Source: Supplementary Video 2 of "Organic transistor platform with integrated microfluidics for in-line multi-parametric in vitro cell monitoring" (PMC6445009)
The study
The authors grow MDCK II cells (a dog kidney epithelial line) on transparent organic electrochemical transistors (OECTs), and follow the cell layer by microscopy and electrical measurement.

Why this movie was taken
It belongs to the electrical wound assay, first set up in a static glass well without flow. A confluent layer is pulsed through the transistor channel (2.7 V, 40 kHz, duty cycle 0.3, 30 s, repeated four times) to electroporate the cells on it; the channel for this assay is given as 100 × 100 µm. Cells express LifeAct-TagRFP, which labels F-actin, shown here in cyan. The black blocks are the gold source and drain contacts, which block the view; the channel lies between them. The small grey inset appears to be brightfield of the channel region. The movie opens with a title card; a clock in minutes is printed on the frames. The image interval, and whether any frames precede the pulses, are not stated. Scale bar 50 µm.

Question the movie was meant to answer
What happens to the cells on and around the transistor channel after electrical wounding, when, and where?

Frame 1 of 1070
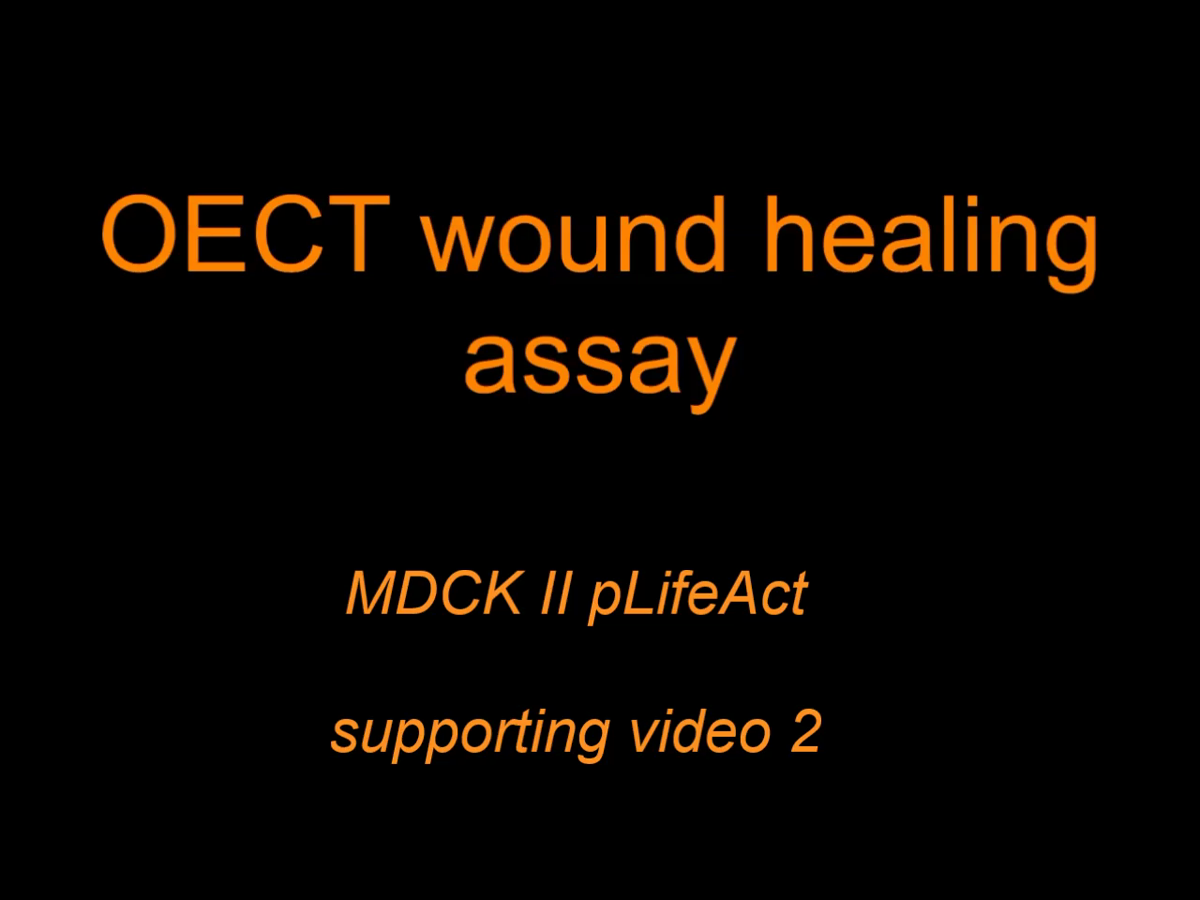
MDCK II cells form a kidney-type epithelium: a single polarised sheet whose neighbours are sealed by tight junctions and held together by E-cadherin adherens junctions, both anchored to a belt of actin and myosin around each cell. That belt carries tension across the sheet, while other actin pools build apical microvilli, basal stress fibres and, at a free edge, lamellipodia. LifeAct-TagRFP binds F-actin, so it should outline the cells and report where filaments gather or are lost, although a cell that leaks its contents can also lose the probe itself.

The experiment pulses the transistor channel under a confluent layer. Electric fields of this kind open pores in the plasma membrane; cells may reseal them or, if ion balance and ATP fail, die. In other epithelia, neighbours then close the gap by crawling in, by contracting an actin cable around it, or by squeezing dying cells out. Which of these happens here, and whether damage stays within the channel, is what the movie can test. Cells over the gold contacts will be hidden.

No cells are visible yet: this frame is only the title card, naming the wound-healing assay and the LifeAct line, so the state of the layer, wounded or intact, remains unknown.

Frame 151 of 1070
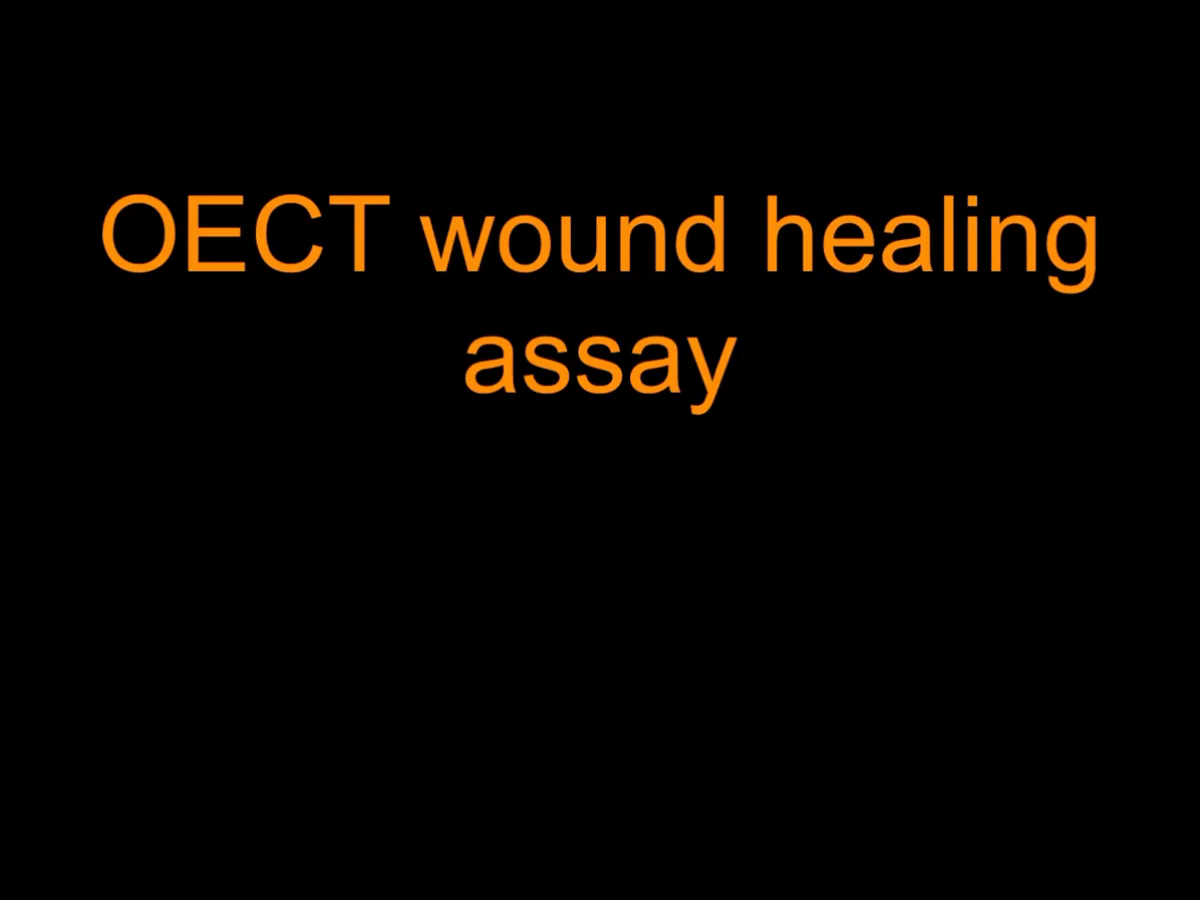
The MDCK II layer is still out of view, so this interval says nothing about its biology: the movie remains on its title cards, with no cells, electrodes or clock shown. The frames that have passed are presentation time rather than experimental time, and should not be counted toward how fast the cells are wounded or recover; only the printed clock can time that.

When the layer appears, the first thing to settle is whether LifeAct outlines a continuous sheet across the channel. Intact junctional actin there would suggest either that imaging began before the pulses or that permeabilised cells had not yet lost their cortex, while a gap or dim, rounded cells would mean that damage was already under way.

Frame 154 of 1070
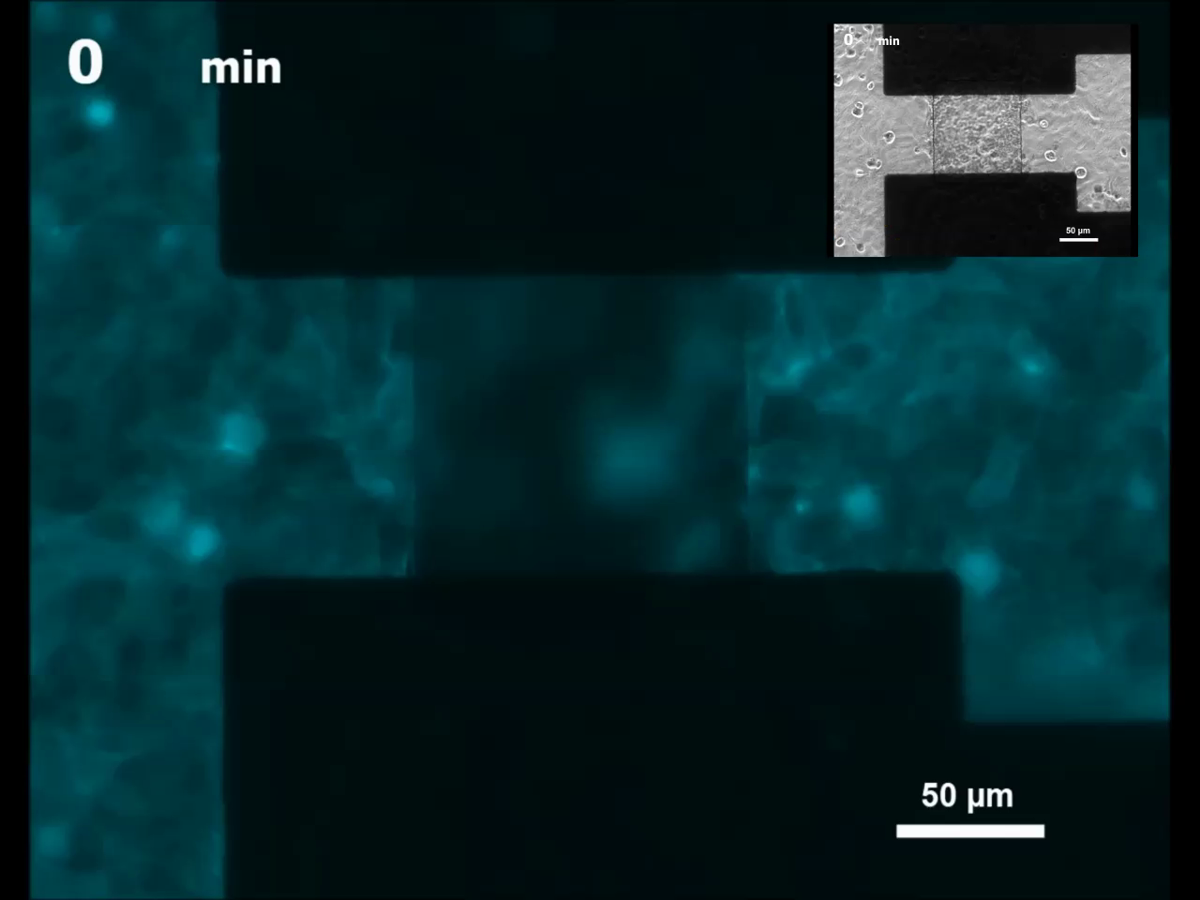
The MDCK II sheet already looks wounded at 0 min, with damage confined to the channel. Outside it, neighbours still form a continuous, flat layer with LifeAct-labelled F-actin. Over the roughly 100 µm channel, cell outlines are missing, and brightfield shows coarse, granular material instead of a smooth sheet. The channel cells have probably been permeabilised and lost their cortex or leaked the probe, while their remains stay in place; the blurred glow is probably a rounded cell or debris lifted out of focus. With no pre-pulse image, this is an inference, and the channel's polymer film could also dim the fluorescence, though that would not readily explain the granular texture.

Cells bordering the channel carry brighter actin patches and strands along its straight edges, but no continuous cable or lamellipodium is clear yet. Scattered bright, round cells also lie far from the channel, so they are probably dividing or shed cells rather than pulse damage.

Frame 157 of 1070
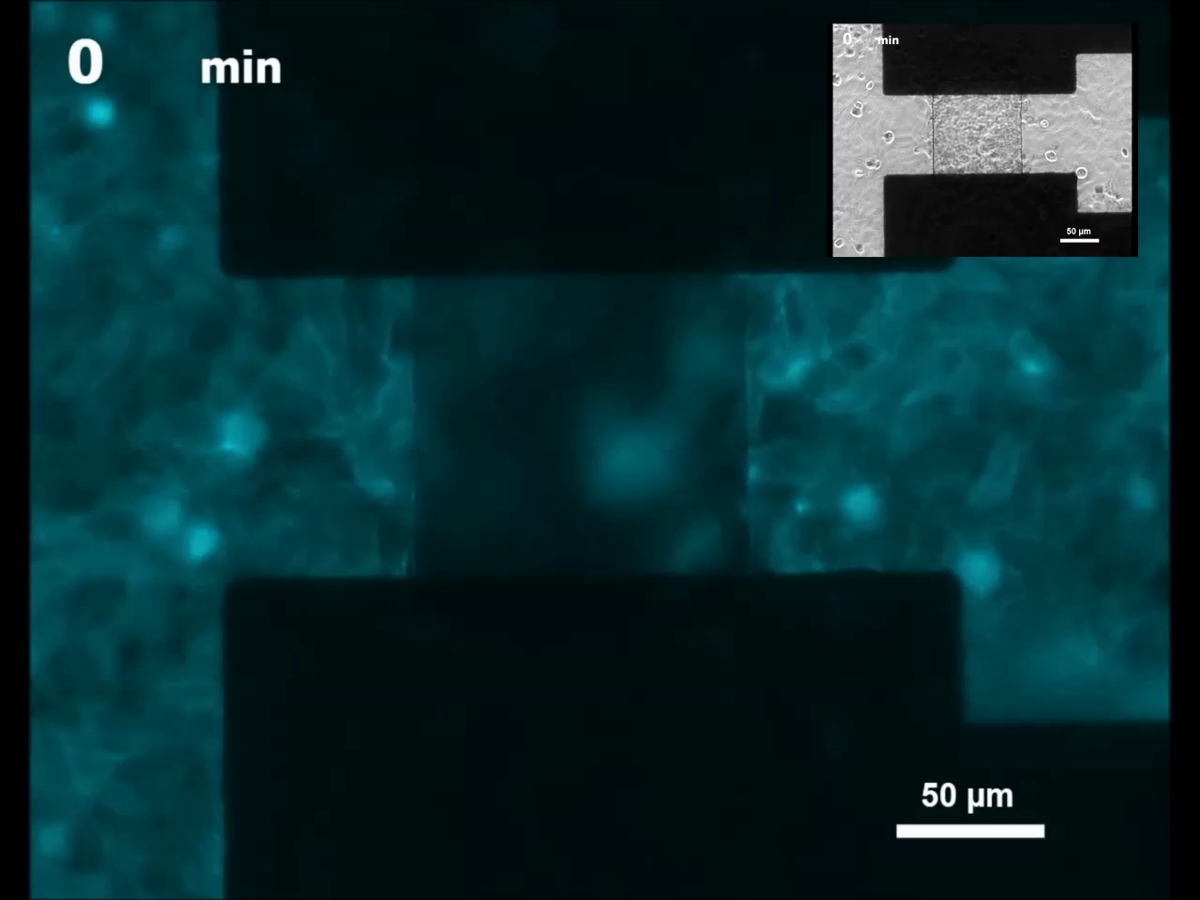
The MDCK II sheet does not visibly change here: the clock still reads 0 min, the channel still lacks LifeAct-outlined cells, and the bordering cells have neither advanced nor assembled a continuous actin cable. The slight sharpening of the filaments affects the whole field at once, so it is image quality rather than actin assembly. The lack of response is expected if almost no experimental time has passed, because in other epithelia a margin usually needs minutes to build a cable or lamellipodia. It therefore says nothing yet about whether these cells can repair the wound.

One caution on the earlier reading of a continuous layer: a few dim, cell-sized patches lie beside the channel, partly outlined by brighter F-actin. They could be cells expressing little LifeAct, since brightness varies from cell to cell even far away, or small breaks where dying neighbours pulled on the sheet. Only their later behaviour can separate these.

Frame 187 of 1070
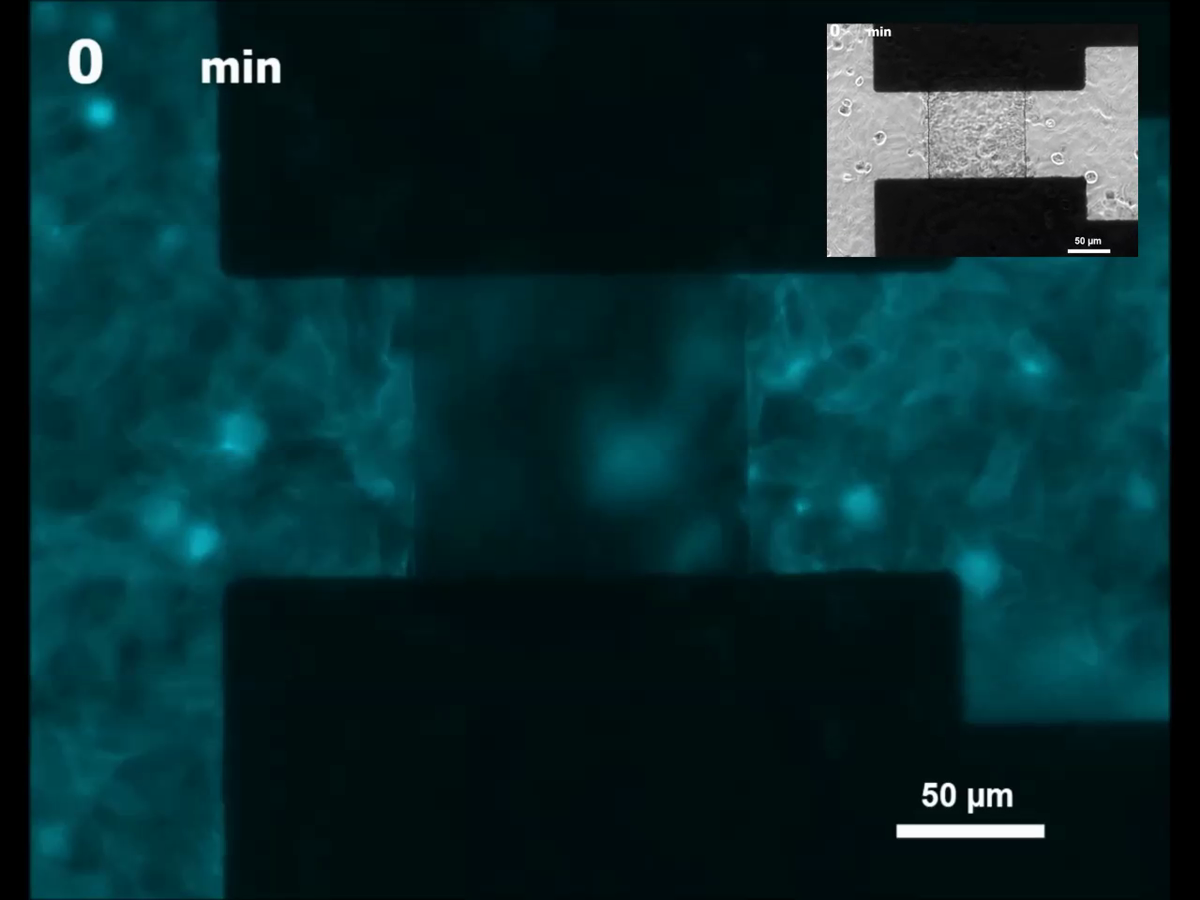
The MDCK II sheet does nothing new here: the clock stays at 0 min and every LifeAct-labelled structure holds its shape and place, so this is probably one held image rather than a period of cellular inactivity. Only the brightfield inset is being enlarged, so its widening channel is not the wound growing or cells swelling.

The larger brightfield view does support the earlier reading that the channel is not bare. Coarse, granular material fills it from edge to edge and stops abruptly where the smoother sheet begins, which suits injured cells or their remains still attached after losing F-actin signal. If so, the neighbours probably cannot simply crawl over free substrate; they would have to push beneath or displace these remains, or wait for them to detach. The straight boundary may partly be the edge of the channel film, so it does not by itself locate the living margin.

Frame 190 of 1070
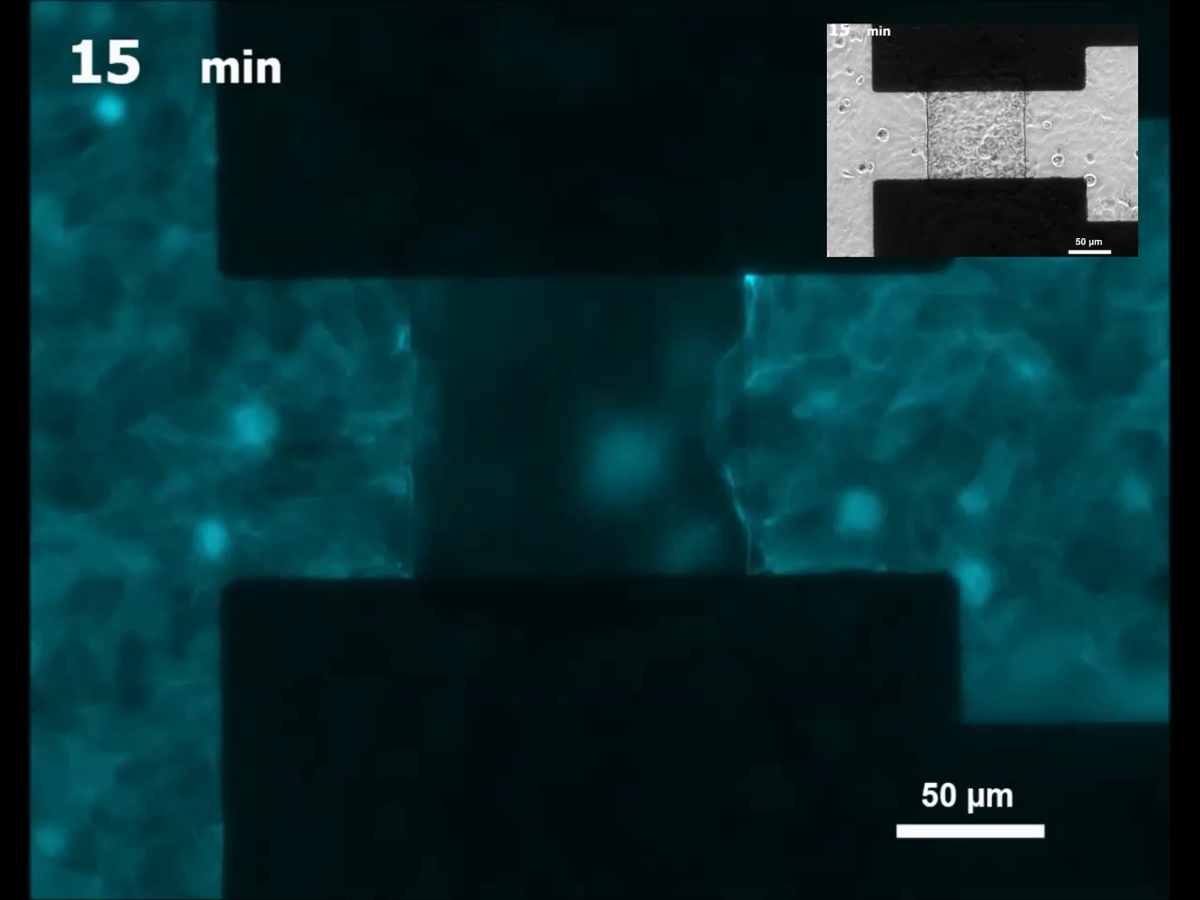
The neighbouring MDCK II cells have begun to respond within 15 min. Cells on one flank have pushed a shallow, bowed front about 10 µm into the channel, edged by a thin line enriched in F-actin. The opposite margin stays near the channel border, with bright actin patches and only a faint haze beyond it.

Losing a neighbour leaves cells with a free edge, and in other epithelia this activates Rac-driven protrusion and Rho-driven actomyosin contraction. The outward bow suggests that crawling leads here: a contracting cable alone would tend to straighten the edge. Its bright rim could still be an early cable segment. About 0.7 µm/min is plausible for lamellipodia.

Brightfield still shows granular remains across the channel, so the front is probably moving under or over them, without waiting for detachment. The blurred body in the channel has hardly moved. Beside the less advanced margin, some dim patches now contain LifeAct-positive strands directed toward the channel, which favours small breaks being covered over stable low expressers.

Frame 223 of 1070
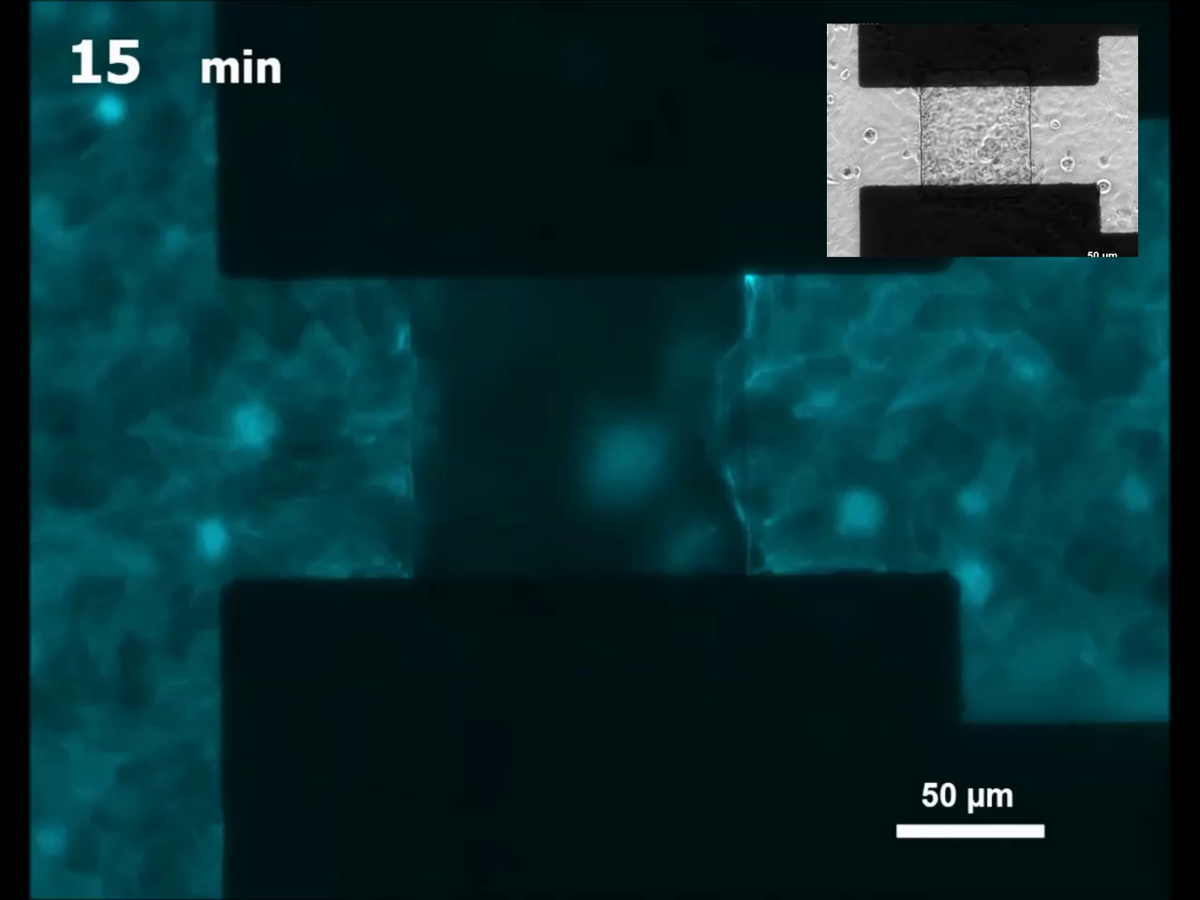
The MDCK II sheet makes no visible move here: the clock stays at 15 min, and the bowed front, the actin patches on the opposite margin and the blurred body in the channel all keep their shape and place. This is probably one held image while the brightfield view is enlarged, so it does not mean that the front has stalled. The earlier 0.7 µm/min is therefore only an average between two time points, and a delay followed by faster crawling would fit as well.

The enlarged view does help locate the living margin. The channel's straight border persists in brightfield even where the LifeAct-edged front has passed it, so that line is probably mainly the film edge. Granular material still reaches it with no visible cleared strip, consistent with cells spreading among the remains. Alternatively, cells straddling the border may have resealed and rebuilt their cortex there; continued advance would favour crawling.

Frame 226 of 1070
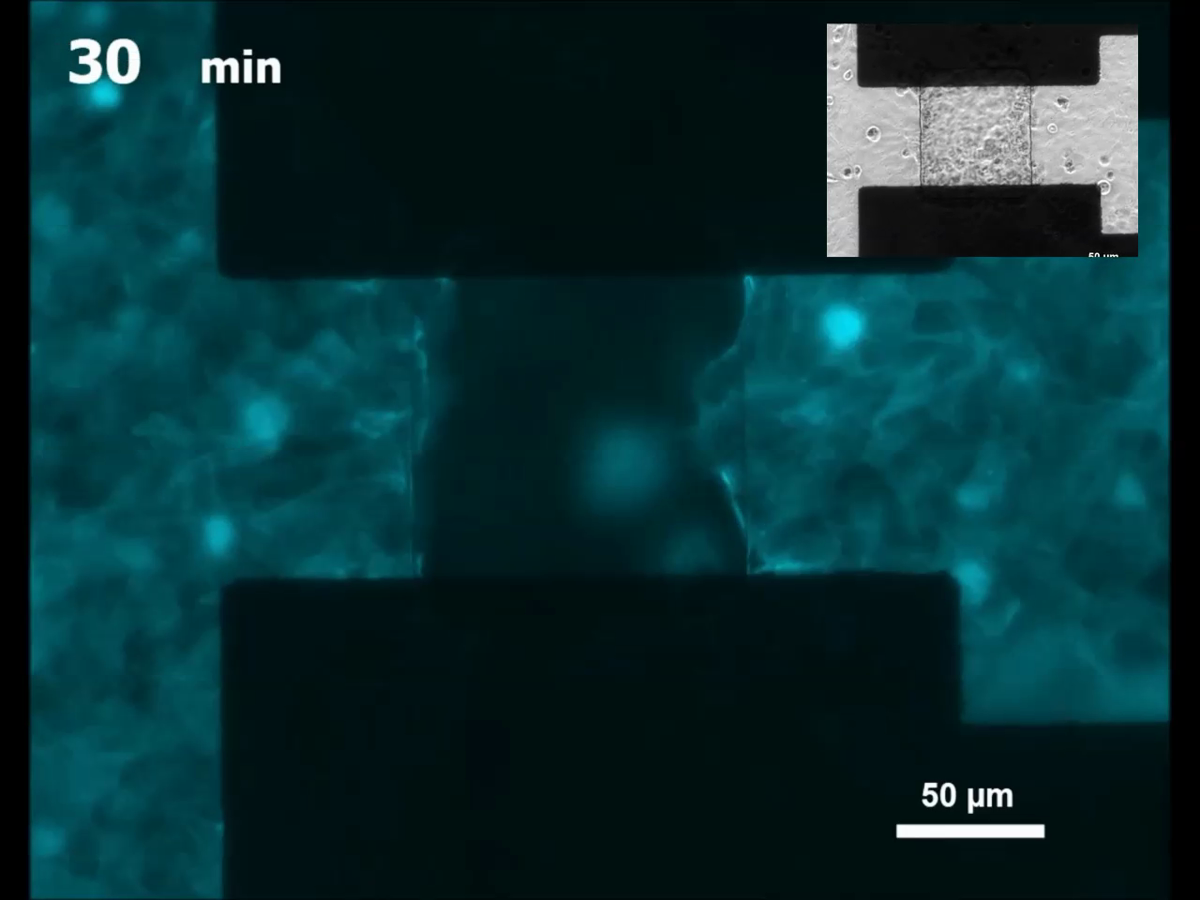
Both flanks of the MDCK II sheet are now closing on the channel by 30 min. The leading front has added about 8 µm, roughly 0.5 µm/min, reaching nearly 20 µm past the film edge, and the opposite margin, still near the border at 15 min, has moved in by about 5-15 µm. This continued advance favours crawling over resealing of border cells.

The front is becoming uneven: broad, faint lobes lead, probably lamellipodia driven by branched actin, while an adjoining straight, F-actin-rich edge has barely moved. That segment is probably under actomyosin tension or anchored to the remains; cells pulling on shared junctions may combine both modes.

The advancing cells dim abruptly at the straight film edge yet stay visible, so the film weakens LifeAct signal but cannot alone explain the missing outlines in the channel. Granular remains persist ahead. A bright round cell newly seen away from the margin could be dividing, shed or drifting.

